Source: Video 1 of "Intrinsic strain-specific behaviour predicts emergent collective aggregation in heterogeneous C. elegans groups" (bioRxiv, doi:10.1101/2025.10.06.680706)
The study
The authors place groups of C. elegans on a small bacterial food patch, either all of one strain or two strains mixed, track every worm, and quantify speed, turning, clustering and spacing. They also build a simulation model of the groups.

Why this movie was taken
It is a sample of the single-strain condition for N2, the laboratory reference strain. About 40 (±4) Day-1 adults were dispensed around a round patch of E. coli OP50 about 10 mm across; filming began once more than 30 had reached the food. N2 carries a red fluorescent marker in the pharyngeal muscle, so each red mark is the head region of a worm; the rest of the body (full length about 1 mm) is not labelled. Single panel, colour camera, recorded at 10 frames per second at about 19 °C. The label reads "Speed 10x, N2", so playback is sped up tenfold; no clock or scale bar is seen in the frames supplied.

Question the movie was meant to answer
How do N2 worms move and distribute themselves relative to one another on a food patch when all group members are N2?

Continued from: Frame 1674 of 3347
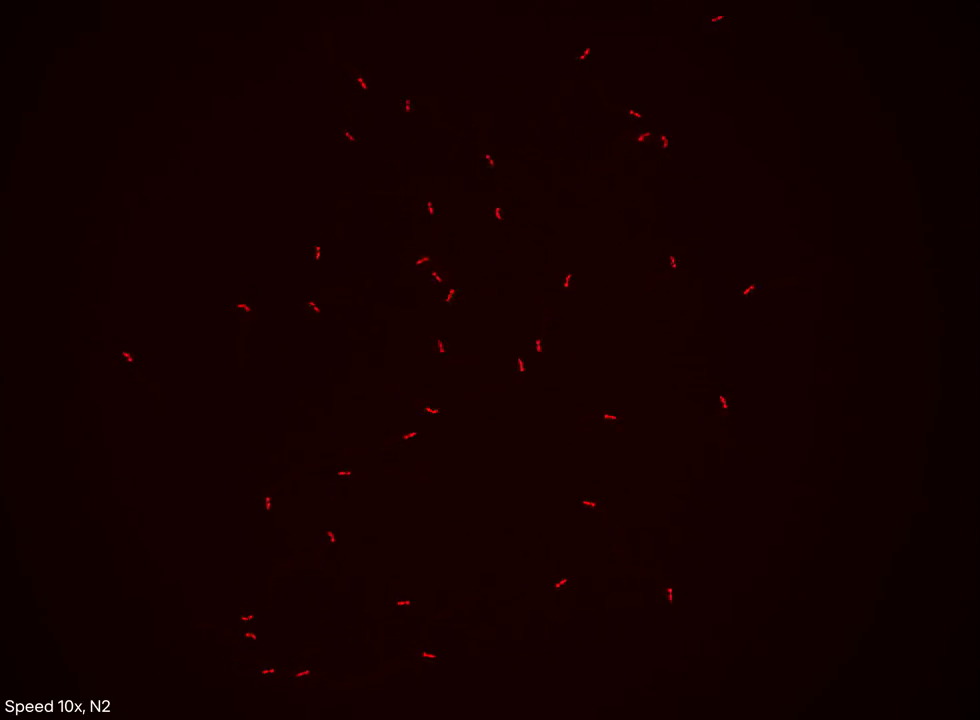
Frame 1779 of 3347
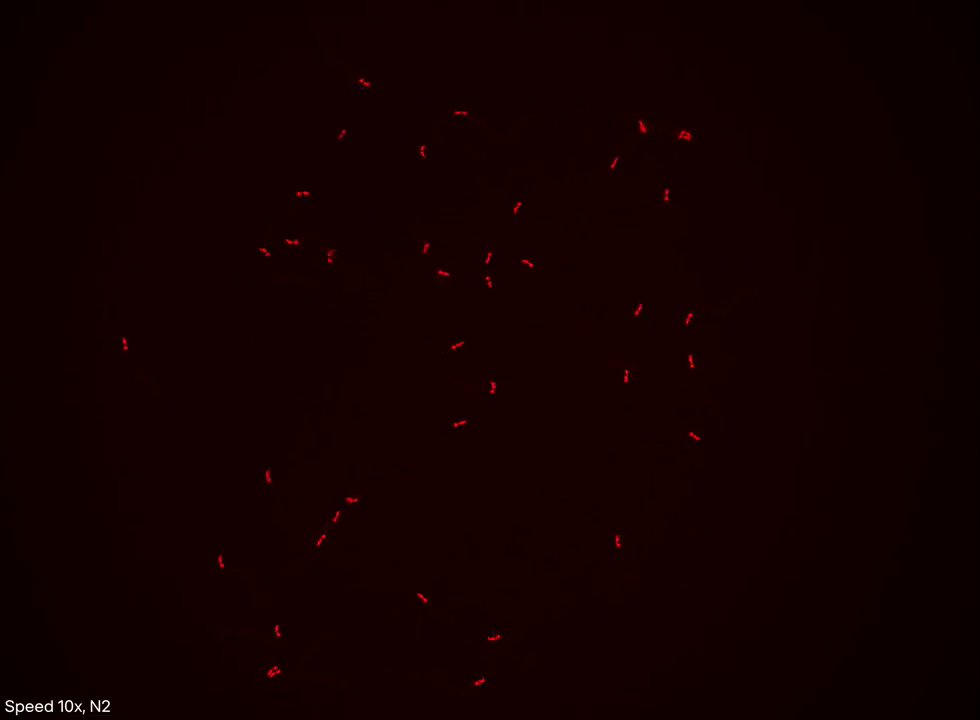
The N2 group now holds company longer at a few places near its periphery, while central contacts remain brief. At the far end of the upper margin, three heads repeatedly touch, form a file and spread apart, ending with an overlapping pair and a close neighbour. Along the lower margin, the loose arc I left open draws into two touching pairs, reopens, then forms a tight knot. It ends as an overlapping pair plus a neighbour, so it did bunch but did not grow. A third gathering develops inward from the lower flank, where three or four heads meet, rearrange and end in a file.

Near the centre, the earlier file breaks up, and two later encounters also separate.

Local grazing probably lengthens peripheral contacts, though weak attraction could add to it. A solitary flank worm still reorients in place, so slow movement needs no visible partner. No head remains beyond the upper margin and about 40 are still visible, so that worm probably joined the group, though its path can't be traced.

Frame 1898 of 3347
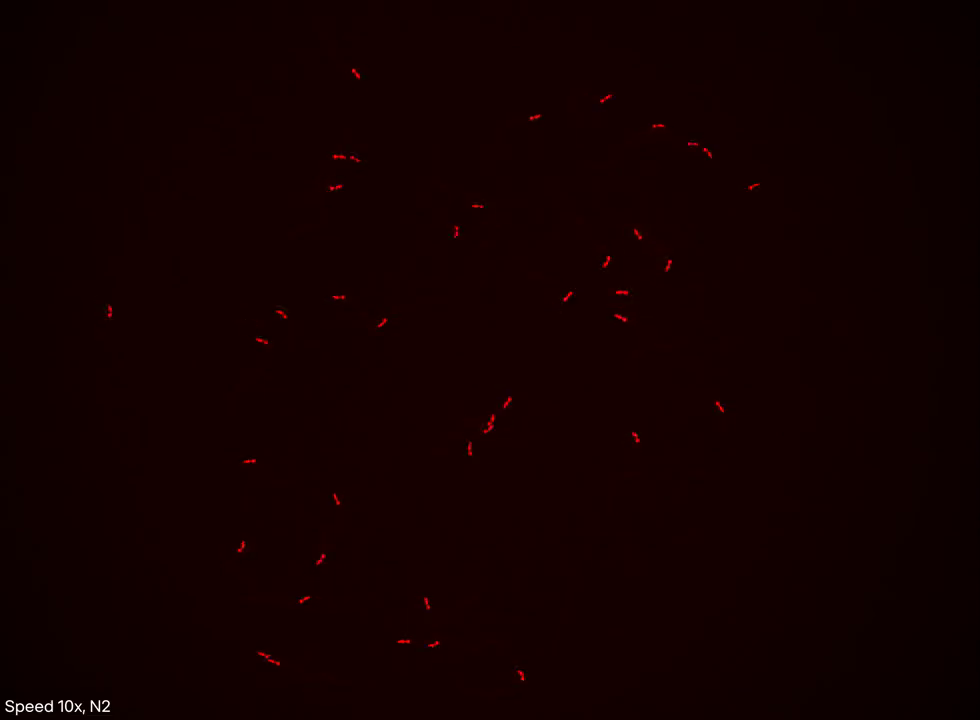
The N2 group still changes neighbours quickly at its centre while keeping some company at the margins, and about 40 heads remain dispersed. The far upper-margin pair touches, parts and touches again, though its third member is no longer distinct. The lower-margin pair also stays close after its neighbour leaves. On the opposite part of the upper margin, two heads are joined by a third and linger, briefly lying side by side. None of these grows.

The file inward from the lower flank loosens and is gone. Central encounters break up too, but four heads then converge into a file, two touching; this is too recent to judge.

One worm crawls out to the extreme upper edge of the group's circular outline, then turns back without crossing it. Worms that poke their heads off bacteria most often reverse in other work (PMC10752585), so the lawn edge could confine the group without social attraction. About six heads now form a loose arc there, perhaps along that edge. A lower resident stays put while neighbours come and go, consistent with independent dwelling.

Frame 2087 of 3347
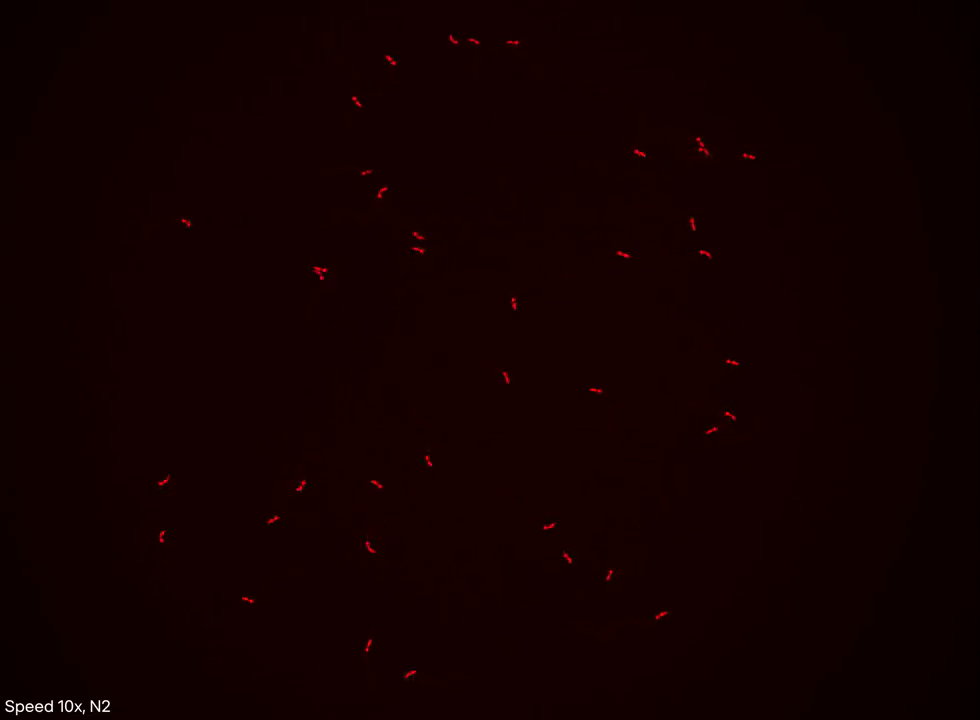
The N2 group now crawls faster than at any time so far, with only about one head in eight nearly stationary, and it keeps dissolving its gatherings and re-forming them elsewhere. About 39 heads are spread across the patch. The central file of four that I left open scatters promptly, and so does the upper-margin trio. The slow lower-margin pair keeps touching for about another 60 frames before it too separates.

The largest crowd gathers inward from the flank opposite the border-grazing worm described below. About seven heads lie within a body length of one another there; they line up, pair side by side, knot into two or three and then disperse. A smaller company of about four lingers inward from the upper flank. Such turnover suggests overlapping visits by roaming worms, perhaps prolonged by local food or weak attraction, rather than a fixed cluster. Grazed-down food could explain the extra roaming, since N2 roams more as bacteria thin out in other work (PMC2762077), but the bacteria are unseen.

Two worms reach the extreme upper margin, touch, and are in a file of three at the end. A solitary flank worm creeps along the group's outline throughout, as if grazing the border alone. A new knot of two or three heads inward from it is too recent to judge.

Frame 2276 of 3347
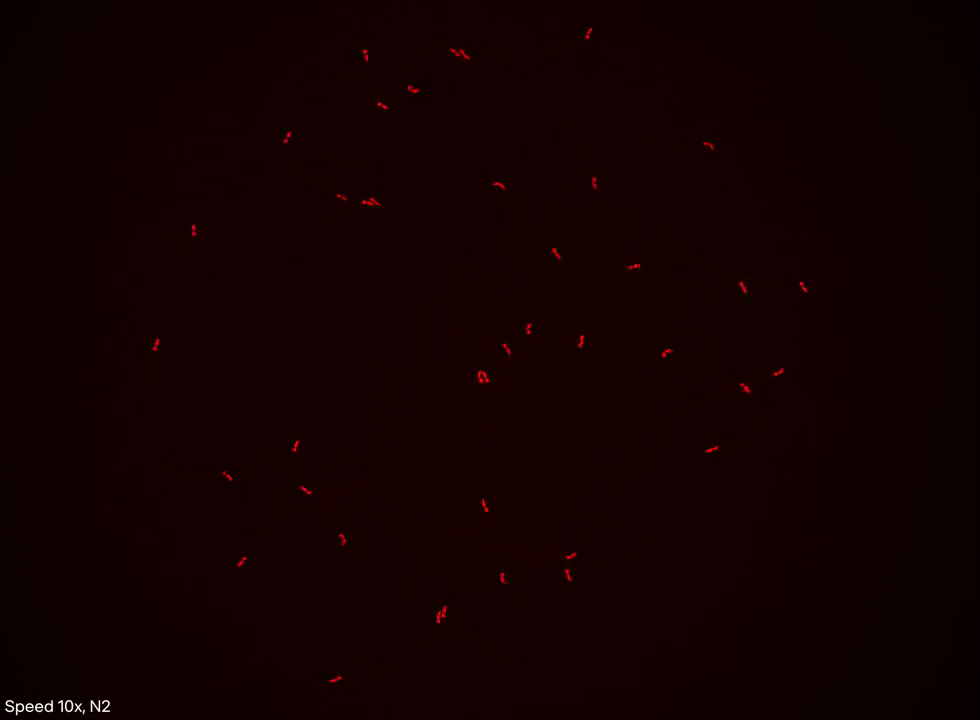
The N2 group keeps about 40 heads dispersed, yet its slower company recurs at the same few places. The flank knot I left open breaks up at once, but three or four heads then gather just inward from the upper flank, where the smaller company lingered before. They stay there, rearranging into touching pairs and files, and end as an overlapping pair plus a neighbour. Contact also keeps re-forming along the upper margin. The larger crowd on the opposite flank does not re-form in the same way. Patchy food or turning at the lawn edge could bring worms back, though weak attraction or cues left by earlier visitors would look similar.

On the opposite flank, two heads stay near each other throughout, briefly joined by a third but without bunching; they are probably, not certainly, the same worms. The border-creeping worm stays within about a body length of its site alone, so dwelling still needs no close head-to-head company.

Central worms remain more mobile, and their first close pair quickly separates. A central pair lying side by side and an overlapping pair near the lower margin are too recent to judge.

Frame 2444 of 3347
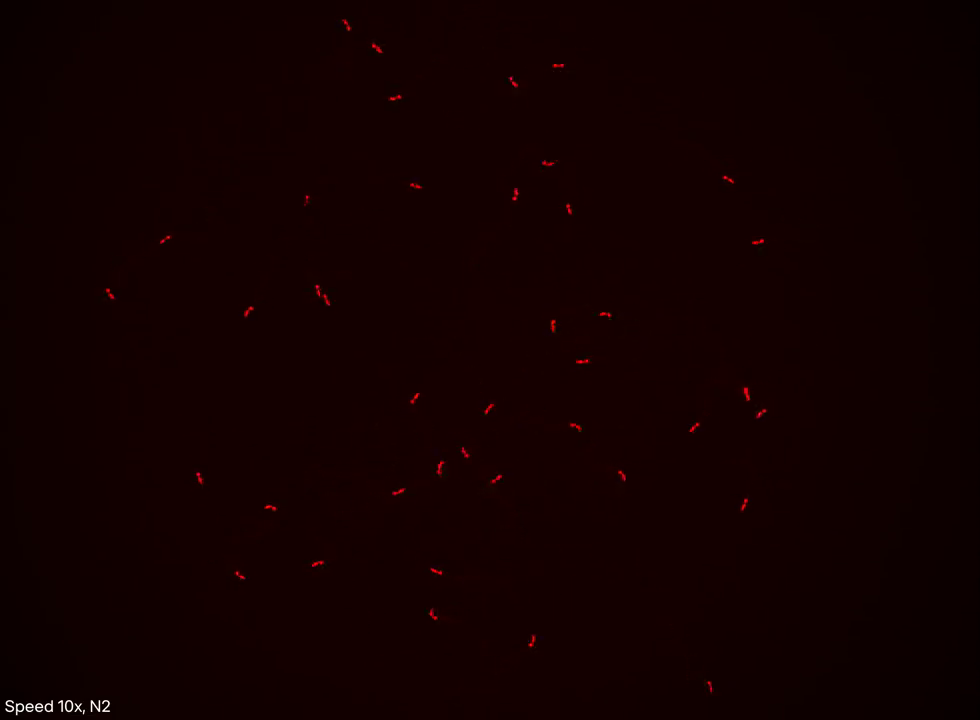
The N2 group still trades neighbours faster than it builds a clump, and about 40 heads remain visible. Both pairs I left open separate promptly. Near the centre about five heads then crowd together, two of them touching, and soon spread out. Another five or so converge inward from the lower margin, rearrange into pairs and thin out. Contacts among mobile worms thus form at high local crowding without becoming self-sustaining, arguing against strong attraction.

Inward from the upper flank, company lasts longer: heads keep pairing and loosening while the gathering shifts, ending as a touching pair. On the opposite flank three or four heads linger, briefly touch and end as close neighbours. Local grazing could prolong both, though weak attraction remains possible.

The border-creeping worm is no longer alone. A visitor crawls up to it, their heads overlap for about 20 frames, and the two stay within roughly half a body length for a while longer. They then separate, and one of them, I can't tell which, moves on along the outline and slows there by itself. A long solitary dweller can therefore take company and lose it again without a cluster forming. One head now lies well beyond the lower margin; I can't tell if it is leaving.

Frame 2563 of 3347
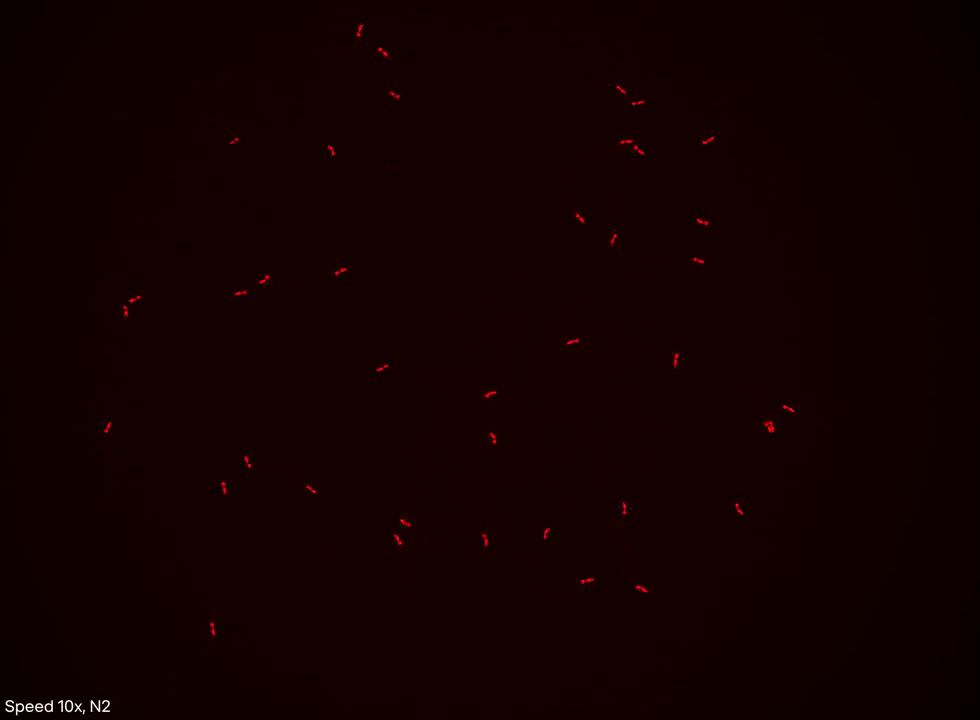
The N2 group holds several small companies longer in this interval, yet none grows into a clump; about 40 heads remain. Inward from the upper flank, two heads stay close throughout, repeatedly touching as they reorient and ending slightly apart. On the opposite flank, three slow-moving heads draw together and loosen, then finish as an overlapping pair plus a neighbour. These are probably mostly the same worms dwelling on local food, though weak attraction could help hold them.

After the central crowd spreads, two or three heads keep pairing and parting there before loosening. My contrast between brief central and longer peripheral contacts was therefore too sharp: company seems to follow slow movement more than position.

The worm beyond the lower margin does not leave. It loops back and forth outside the group, passing out of view for a short time, and then, probably the same animal, crawls quickly inward and rejoins the others, consistent with a local search after losing bacteria. Toward the far upper margin, about six roaming heads crowd loosely, then thin into two close pairs. A slow flank worm has just gained a neighbour; these three pairs are too recent to judge.

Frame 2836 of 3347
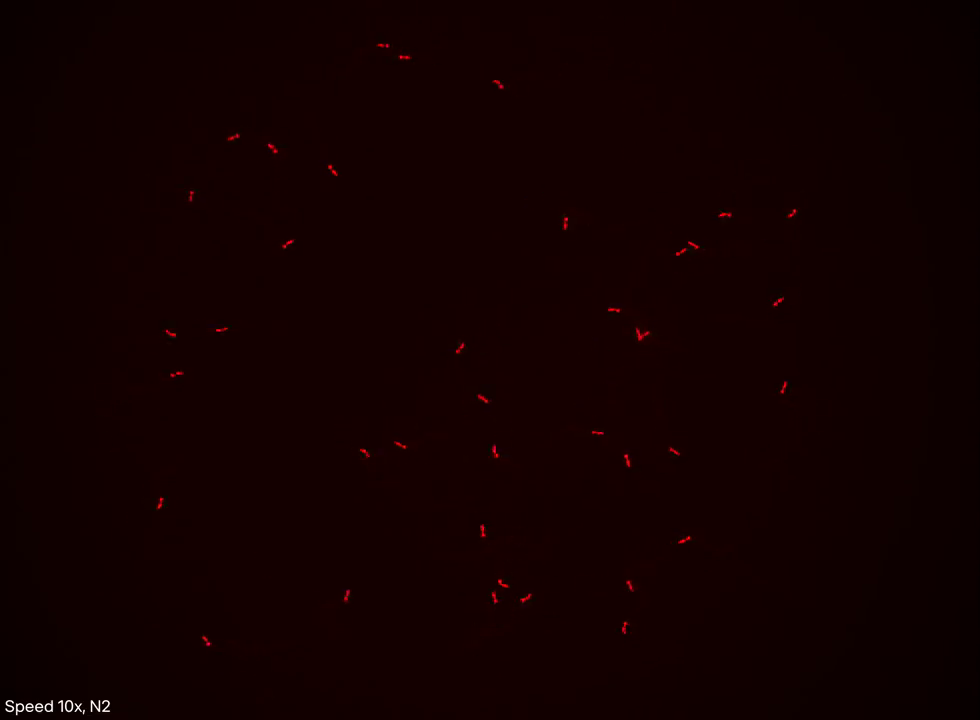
The N2 group breaks up every company I left open, leaving about 40 heads dispersed. The slow flank worm and its neighbour touch once and then part early, and the two far upper pairs regroup, briefly overlap and then empty that area. The opposite-flank gathering re-forms as about four heads, then two or three, before it too disperses, so dwelling on local food probably delays separation without fixing the membership.

Along the upper margin, three heads draw into a tight knot and linger, then open into a loose four, with a close pair there at the end. Other encounters, overlapping or side by side, dissolve quickly. A V-shaped contact near the centre is too recent to judge.

Two worms leave across the upper flank in quick succession. One ranges far out for about 100 frames, the other for roughly half as long, each making several turns before both come back to the group's edge. They crawl several times faster outside than worms typically do within the group, as expected when worms lose food contact and search for it, which would return them without any response to neighbours. Heads become sparse in an inner upper area, to well under half of an even spread, perhaps because worms cross it quickly or food there is thin, but bacteria and bodies are unseen.

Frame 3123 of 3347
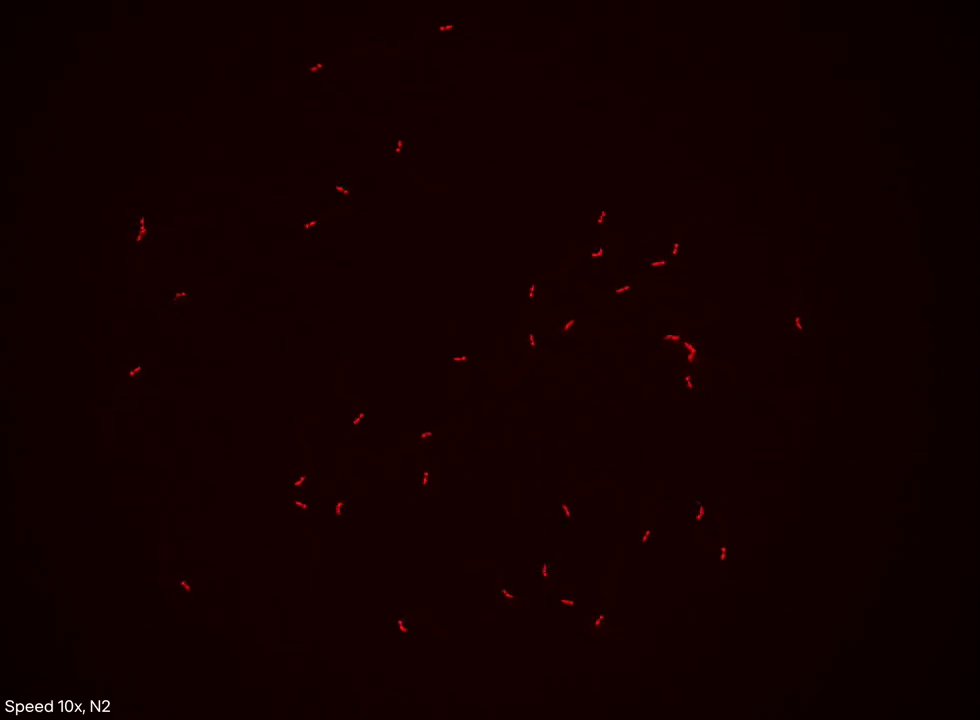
The N2 group still fails to turn crowding into a clump. The V-shaped contact near the centre parts at once, and an overlapping pair with two neighbours that forms below it disperses promptly. About a dozen heads then crowd loosely inward from one flank, thin out and later crowd there again. They end with an overlapping pair flanked by two neighbours in a file, too recent to judge. Recurrent crowding with short contacts suggests local food draws repeated visits, with at most weak attraction between worms.

Two worms at the upper margin that were close before drift apart yet probably both stay along it, so the edge or its food seems to hold them more than each other. Two lower-margin heads also meet end to end, then separate. On the opposite flank, one worm shuttles back and forth for about 150 frames with its head less than a millimetre past the group's outline, and a second pokes out beside the lower part of that flank; both come back in. They look less like departures than like worms reversing at a lawn edge, which is the usual response to that edge in other work (PMC10752585).

About 39 heads remain. Individual worms do enter the sparse inner upper area, favouring brief crossings over avoidance. A touching pair has just formed on the opposite flank.

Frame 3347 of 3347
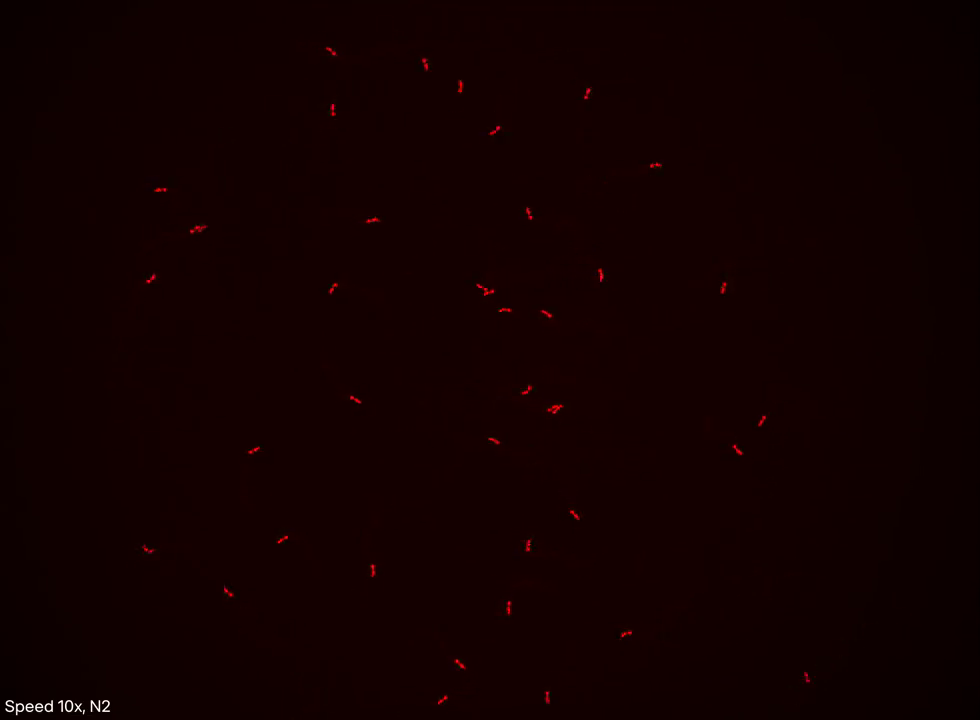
The N2 group ends as it began: dispersed, with about 40 heads in view and crowding that still doesn't become a clump. The flank file I left open breaks up at once, and the crowd around it thins as its worms spread out, some into the inner upper area, which is no longer sparse. Another pair touches farther along that flank and parts. On the opposite flank the touching pair opens, yet about three heads linger there throughout. Two upper-margin residents also barely travel, and one briefly touches a visitor.

Near the centre, two heads stay in contact for about 100 frames, side by side and then end to end, and part and meet again until about four gather, finishing as a touching pair with two neighbours. They are probably mostly the same worms, which supports company following slow movement rather than position.

Excursions become frequent. One worm crosses the upper margin and another the lower flank, each goes well outside, turns and probably returns, and a further worm has gone far beyond the lower flank and is just turning back. Losing food probably triggers these turns.

The simplest reading is that each worm switches between roaming and food-evoked dwelling, so overlapping stays prolong contact. Weak attraction can't be excluded, and NPR-1's role is untested within a single-strain movie.

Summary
Each N2 worm crawls by body undulation while its pharynx pumps bacteria. The group's layout seems to emerge from individuals switching between roaming and slow, local feeding. Times are frame numbers because the movie's real-time sampling isn't stated.

About 30 heads are visible at frame 1, and arrivals bring the count to about 37 by frame 211 and 40 by frame 687, near which it stays. The heads fill a sharply bounded circle, probably the food patch, whose edge is unseen. The group first slows: head pace falls to about half its opening value by frames 491–848, when about four heads in ten are nearly stationary. It then speeds up gradually, passing its opening pace by frames 1898–2087, with about one in eight nearly stationary from then on. Throughout, heads meet, touch and part. Small companies, usually of two to five, last longer where worms barely travel, mostly along the margins (such as a trio at the upper margin through 995–1177) and sometimes near the centre (2444–2563, 3123–3347), but none grows into a clump. Looser crowds reach about a dozen heads (2836–3123) and then thin. Excursions beyond the circle recur, especially late.

From other work, food slows N2, partly through dopamine (PMC13401234), and high NPR-1 activity suppresses aggregation (PMC6522220); neither pathway was measured.

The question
N2 worms spread across the presumed patch as individuals. Slow, reorienting worms coexist with travelling ones, and contacts are small and reversible. Most tracked head contacts last under 20 frames, though lost identities shorten some. Heads lie near one another about as often as if scattered at random with the same distance from the centre: about 9% sit in groups of three or more, against 8% by chance, and no such group exceeds five. In the study's companion single-strain npr-1 movie, measured the same way, about 65% do, against 24% by chance, and large clumps are obvious.

So the movie answers the spacing question clearly: any attraction between N2 heads is weak. Bodies and food are unseen, so body contact is undercounted, and overlapping heads may be missed. One group per strain shows no replicate variation, and the strain comparison does not by itself show how NPR-1 acts.

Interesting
First, the whole group slows and then speeds up again, and at its slowest the solitary worms are at least as slow as crowded ones. Early slowing fits worms settling on food; later roaming could mean grazed-down food, since N2 roams more as bacteria thin out (PMC2762077), or recovery from handling. Confidence is high for the change, low for the cause. Measuring bacteria over time, and moving worms to a fresh lawn late in the run, would test it.

Second, gatherings recur along the upper margin and inward from the upper flank, while an inner upper area is sparse for a time (2563–3123) and refills by the end. Uneven food, edge turning or cues left by earlier visitors could explain this. Confidence is moderate for recurrence, low for cause. Imaging fluorescent bacteria, then repeating on uniform lawns and lawns conditioned by worms, would separate these.

Third, worms outside the circle crawl about three times faster than those inside and usually come back (687–848, 2444–2563, two worms in 2563–2836, and again in 3123–3347); one went out of view (1401–1555). Food loss probably triggers the fast search and return, confining the group without social attraction. Confidence is high for the behaviour, moderate for its cause because the lawn is unseen. Single worms on a visible lawn, and food-sensing mutants, would test it.

